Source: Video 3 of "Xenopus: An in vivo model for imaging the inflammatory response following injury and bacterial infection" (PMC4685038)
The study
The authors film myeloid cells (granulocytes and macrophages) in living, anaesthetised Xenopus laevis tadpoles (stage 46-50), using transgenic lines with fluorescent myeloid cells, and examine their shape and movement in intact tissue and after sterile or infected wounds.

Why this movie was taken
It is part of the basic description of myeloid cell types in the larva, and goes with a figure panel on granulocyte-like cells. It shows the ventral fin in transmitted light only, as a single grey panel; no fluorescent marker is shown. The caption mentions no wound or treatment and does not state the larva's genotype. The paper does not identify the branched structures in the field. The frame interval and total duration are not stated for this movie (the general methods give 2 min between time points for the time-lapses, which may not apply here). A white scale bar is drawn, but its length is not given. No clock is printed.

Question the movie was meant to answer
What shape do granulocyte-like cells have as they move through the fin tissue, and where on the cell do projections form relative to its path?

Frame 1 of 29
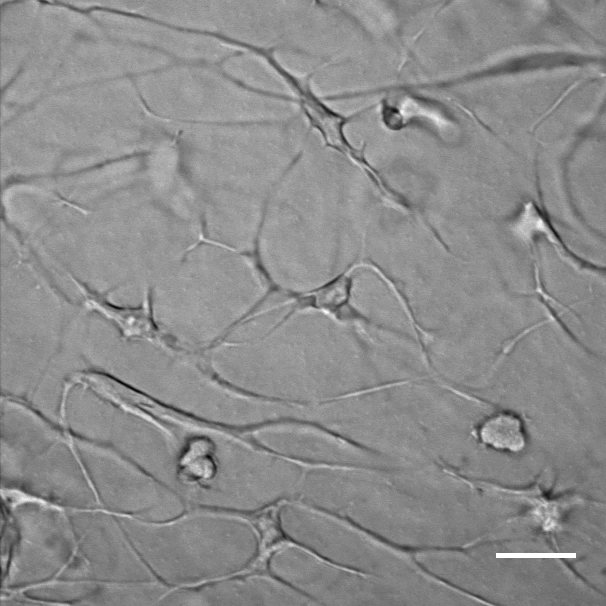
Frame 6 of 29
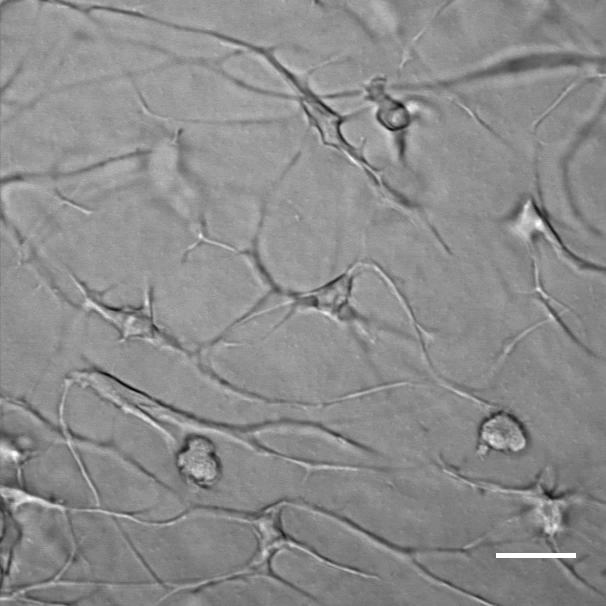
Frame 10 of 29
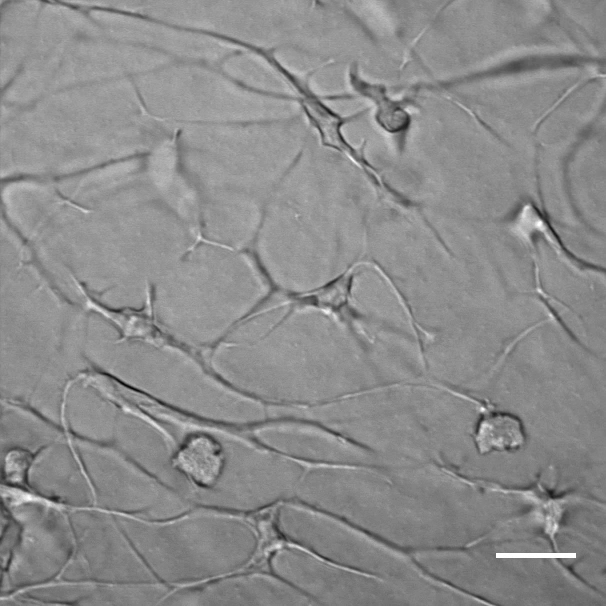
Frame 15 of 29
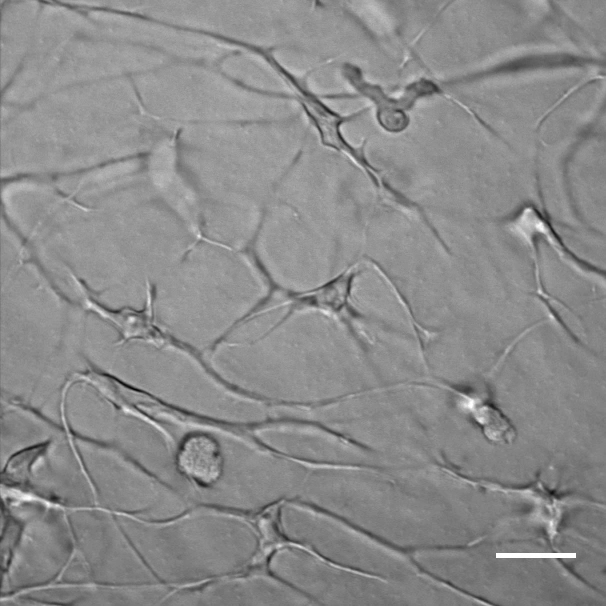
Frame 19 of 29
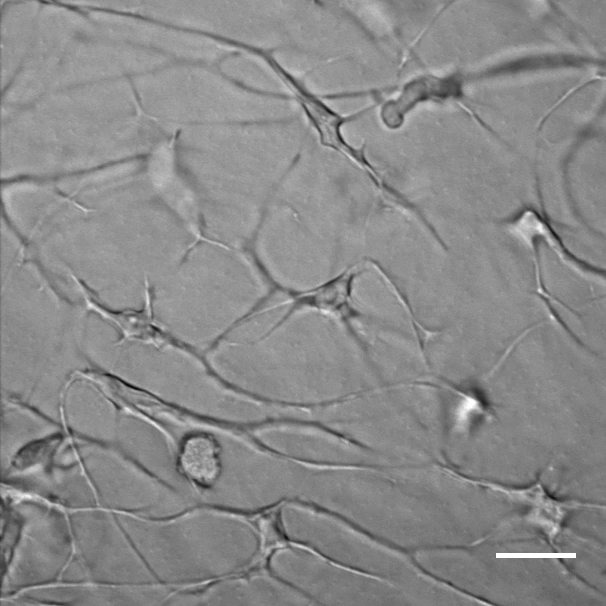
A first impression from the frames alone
Upper cell may enter the focal layer through its stationary knob. Seen: a bright, blurred curved body is attached to a sharp dark knob (1-4). The curved body disappears (6-11) as the knob swells nearly in place and sharply focused arms grow from it (6-16). Inference: material may pass from another depth through one point into the imaged plane, roughly the reverse of the lower-right cell. If so, the knob is first a receiving compartment and later a rear, and the anchored spot could be a gap in a layer rather than only an adhesion. This differs from the notes' reading of a simple uropod.

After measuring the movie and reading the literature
A frog immune cell moves between tissue depths
In a tadpole fin with no stated wound, one immune cell that starts mostly out of focus shortens towards a sharp round knob and then crawls away in the focal plane, while one neighbour does roughly the reverse; whether either passes through a hole in a tissue layer is untested.

No z-stack, matrix label or volume measurement exists for this movie, so a hole in a tissue layer is untested. What can be tested is whether the cell changes depth, and it appears to.

In frames 1-4 the upper cell has two parts at different focus: a sharp knob and a blurred, bright curved body. In the same frames the knob edge is about 2.4 px wide, the body's edges 4-8 px. The body shortens from its far end, 61 to 19 px along its axis by frame 13, while the brightest point from frame 4 stays beside the knob at (408-410,108). The knob's left and bottom edges move out by 5-6 px, sharp arms grow, and the knob then shrinks as the arms carry the cell away. Static structures keep their sharpness and position. Ten of the 29 frames are repeats, so this rests on 19.

Some measurements do not help. Raw knob width does not grow, probably because the body's dark rim inflates the early values. The bright area is not monotonic, the brightest point is elsewhere in frames 1 and 3, and no waist is resolved early.

Of four followed cells, one more changes depth clearly. The lower-right cell's sharp granular area falls from 1719 to 61 px (frames 10-19) as a bright blurred lobe grows; its brightest point is fixed only in frames 15-19. So there is one cell in each direction. Both are bright when out of focus, which suggests the same side of the plane.

Video 2 gives one partial parallel, after UV exposure: a cell nearly without GFP gains a GFP-bright tip that grows from 136 to 464 px while moving about 8 px, and other cells stay bright. The matching grey area was unreliable. In Video 4, neither of two cells shows an out-of-focus body, yet one forms a round rear knob: the knob alone is ordinary.

Depth movement is well supported, and the knob's change from leading to trailing part follows from the sequence. A cell climbing through loose mesenchyme while held on a fibre explains this at least as well as a pore; fibres lie near both sites.

The paper describes only compact cells with few lamellipodia. Fig. 1D, near frame 12, marks the arms and the lower-right bleb as projections, when the upper blurred body has nearly gone, so the still hides the depth change. Passage of macrophages through collagen holes is known in zebrafish larvae (PMC6581915). The remaining new part is a candidate case in the Xenopus fin. Z-stacks with labelled laminin or collagen would decide it.

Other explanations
1. Depth movement in loose fin mesenchyme with the knob merely held on a fibre or cell process, no pore. For: fibres lie close to both sites, the lower-right site is at the tip of a cell process, and the upper cell shows no early waist. Against: two-lobed shape of the lower-right cell in frames 13-14 and two cells each using one spot. About 45-50%; as likely as or likelier than a gap.
2. In-plane body retracting into a uropod. Against: the body edge blur is about 1.6-3.3 times that of the knob in the same frames. For: Video 4 shows a round rear knob with no out-of-focus body. About 8%.
3. Focus drift or a changed best-in-focus slice. Contradicted by static sharpness and registration.
4. Two overlapping cells. Against: the body shortens to the knob and nothing leaves separately. About 5%.
5. Passage through a vessel or lymphatic wall. No moving blood cells seen at the site; not excluded. About 5%.
6. A temporary bleb or phagocytic cup. The whole cell later moves off; unlikely.

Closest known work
NEAREST, opened by passages: PMC6581915 (van den Berg 2019, zebrafish larvae). Macrophages pass pre-existing holes in the collagen I layer in 5-30 min; gaps of 1-4 um occur along the horizontal myoseptum in all larvae examined and are proposed as surveillance portals in healthy skin. Same: innate cells changing depth at small sites. Differs: zebrafish, labelled collagen, crossing filmed next to pre-neoplastic clones. What would be left as new: one such candidate event inwards and one outwards in a Xenopus fin with no stated wound, without proof of a hole.
PMC4471895 (opened by passages): origin of Xenopus and axolotl fin mesenchyme; tissue context only.
Abstract seen, not opened: PMC10431918 (CD31 and uropod detachment in extravasating neutrophils); PMC11294460 (dendritic cells cross lymphatic endothelium at multicellular junctions); PMC7237208 (amoeboid and branched mpeg1+ cells in zebrafish skin).
Nine searches found no Xenopus fin report; only open-access titles and abstracts are covered.

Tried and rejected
Focus drift, registration drift and repeated frames as causes. Circle fitting of the knob, unstable in frames 1-3. Knob area, capped by its window. Total cell area, 4660 to 6251 then 3968 px, contaminated by haloes and the spike, so volume transfer was not computed. Dark-deviation integral, contaminated by the late background. The lower-left cell was not counted as a repeat: no fixed point. The dark spike below the knob in frames 3-11 is unexplained. Video 9 is fluorescence only and Video 11 too coarse.

